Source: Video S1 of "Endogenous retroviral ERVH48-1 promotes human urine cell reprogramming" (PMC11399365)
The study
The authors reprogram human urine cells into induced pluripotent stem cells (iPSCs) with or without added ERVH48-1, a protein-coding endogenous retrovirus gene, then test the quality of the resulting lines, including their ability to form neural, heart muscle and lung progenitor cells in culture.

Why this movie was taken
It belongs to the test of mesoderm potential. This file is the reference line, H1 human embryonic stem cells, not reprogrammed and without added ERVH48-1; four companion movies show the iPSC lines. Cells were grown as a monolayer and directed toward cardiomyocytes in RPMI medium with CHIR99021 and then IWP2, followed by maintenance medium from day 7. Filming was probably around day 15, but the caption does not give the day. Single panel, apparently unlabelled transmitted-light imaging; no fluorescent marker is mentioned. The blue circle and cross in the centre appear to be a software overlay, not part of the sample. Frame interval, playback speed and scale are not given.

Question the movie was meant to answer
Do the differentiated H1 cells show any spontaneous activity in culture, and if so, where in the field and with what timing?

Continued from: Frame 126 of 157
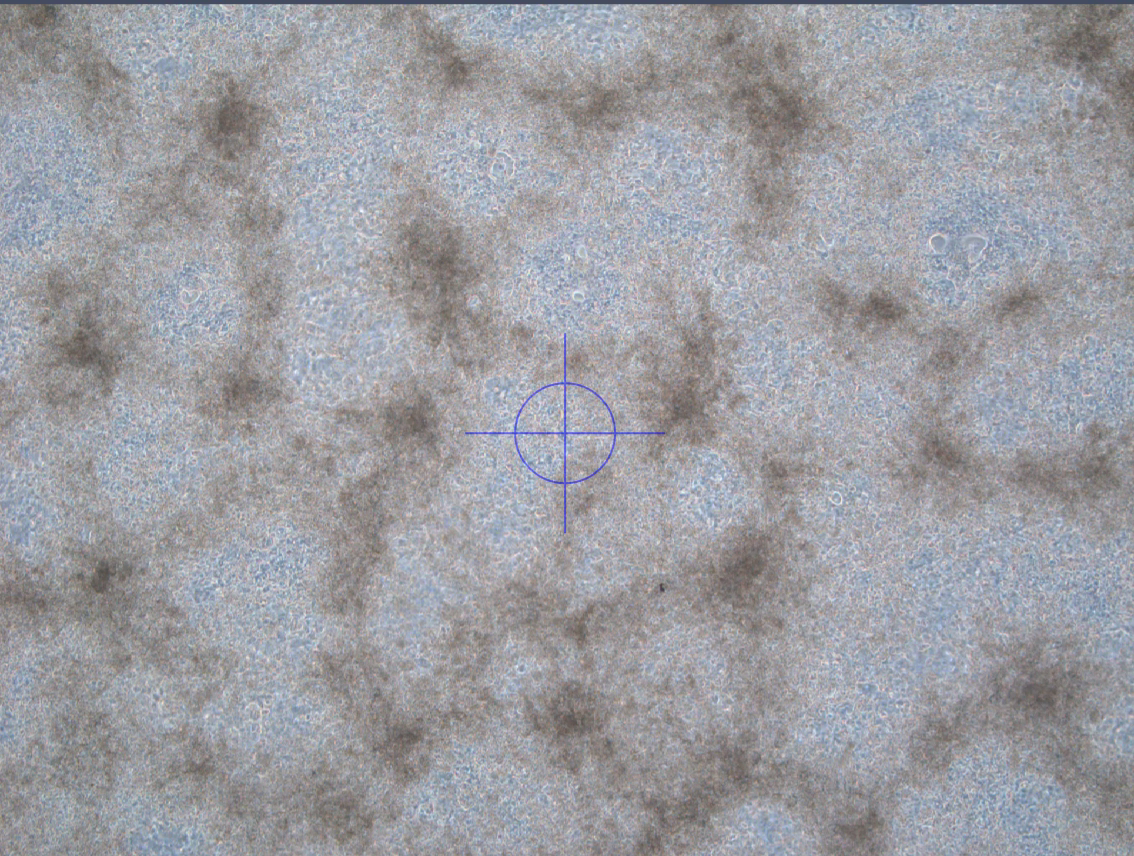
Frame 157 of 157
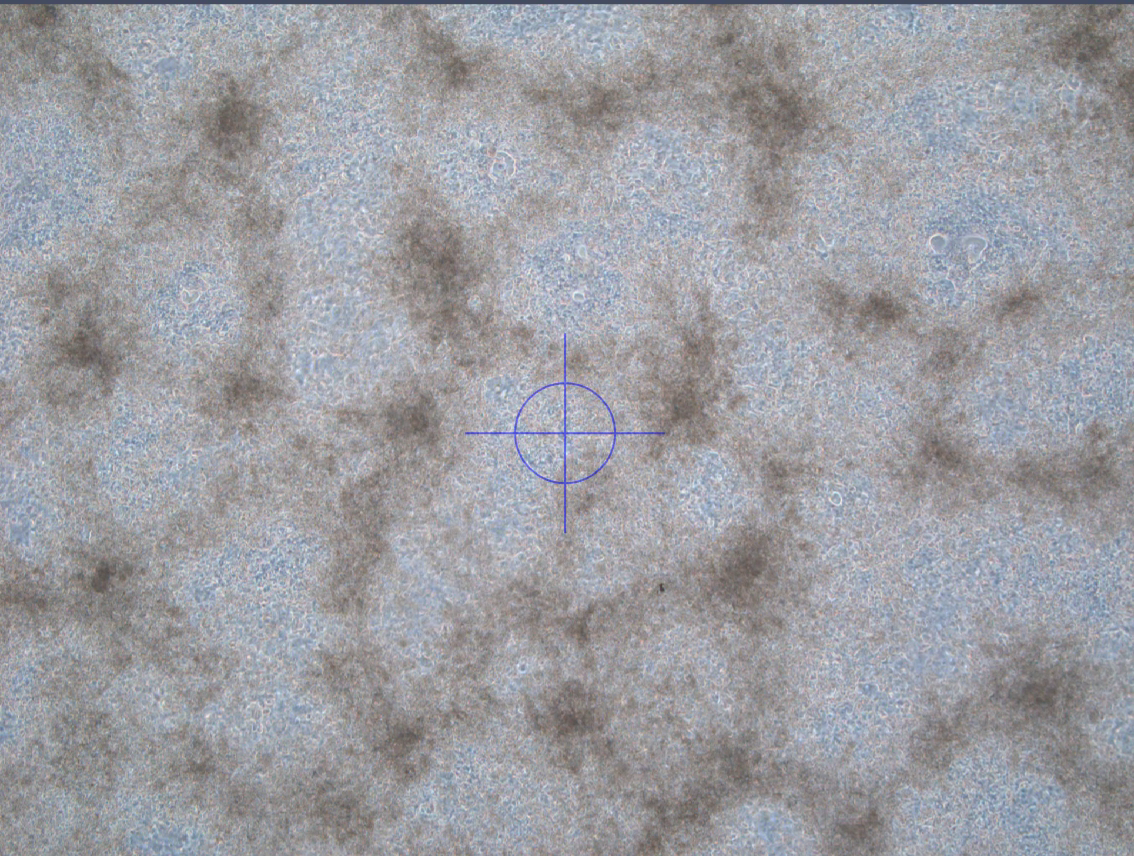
The sheet keeps its rhythm to the end. A seventh contraction enters beyond the paired cells near frame 127, passes the centre near 137 and leaves by about 147. The eighth then enters and has reached the centre at frame 157, where filming stops. Successive passages through the centre have stayed 20–21 frames apart, and the path has not changed.

The displaced look of the thin area above the ridge at frames 137 and 157 is therefore the same phase of two consecutive beats. The paired cells look still at those moments because the wave has already passed them. Such steadiness fits excitation from one dominant pacing site, or from a wave circulating outside the field, spreading through well-connected cardiomyocytes that relax before each new beat. Electrical conduction is inferred from the orderly delay, since only movement is visible. A rate in seconds cannot be read, and beating tissue could still carry non-contracting cells along, so the movement does not give the fraction of the sheet that is cardiac.

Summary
The mesoderm-directed H1 culture beats spontaneously across the whole field, as a contraction wave that probably runs through coupled cardiomyocytes. Each wave enters beyond the paired round cells, crosses the centre and the long ridge as a nearly straight front, and leaves through the thin area with the looped cell. Fronts pass the centre near frames 13, 34, 54, 75, 95, 116, 137 and 157. Seven crossings are complete and an eighth is halfway when filming stops.

Tissue ahead of each front is pulled toward it, neighbouring cells draw together by about half a percent as it passes, and tissue behind swings the other way before creeping back. Known physiology explains this: depolarisation passes through gap junctions, calcium lets myosin pull on actin, and calcium reuptake permits relaxation. None of these molecular steps is visible here. The network of ridges is essentially unchanged from start to end, so relaxation leaves no lasting shortening.

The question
Yes. The H1 cells show regular spontaneous movement, with no stimulation described. It involves thin areas and dense ridges alike. It is largest around the centre and long ridge and in the looped-cell area, and smaller, but present, on the paired-cell side. Beats recur every 20.4–20.9 frames, and a front needs about 19 frames to travel from corner to corner, so opposite sides are far out of step. That ordered delay rules out dish movement or a focus change as the main cause. No rate in beats per minute follows without the frame interval. Cardiac identity is likely but unproven without a marker.

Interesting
First, successive fronts are only about 1.3 field widths apart, a ratio that needs no time calibration. In other human embryonic stem cell-derived sheets, conduction was about 35 mm/s at day 18 and 120 mm/s at day 28 (PMC5339708). If this field spans a few millimetres and the beat rate is ordinary, the wave here would be much slower, suggesting immature or sparse coupling. Confidence is moderate that conduction is slow. Scale, frame rate and voltage imaging, with connexin 43 staining, would test it.

Second, the steady interval and path suggest one source outside the field. A pacemaker site and a wave circulating around a loop would look alike here. Confidence in a single source is fairly high, but in its nature low. A wider field would decide. The four companion iPSC cultures also move, three of them with patchier timing across the field, so a single straight front is not a general feature of these cultures.

Third, each patch moves first one way and then the other. Passive pulling by neighbours is likely: other hiPSC-cardiomyocyte monolayers on rigid surfaces show multiphasic motion that disappears on detachment (PMC9299844). Contraction order can also differ from electrical order (PMC7511828). Confidence is moderate. Simultaneous calcium and motion recording, then troponin T and stromal staining of the same field, would separate active from passive tissue.

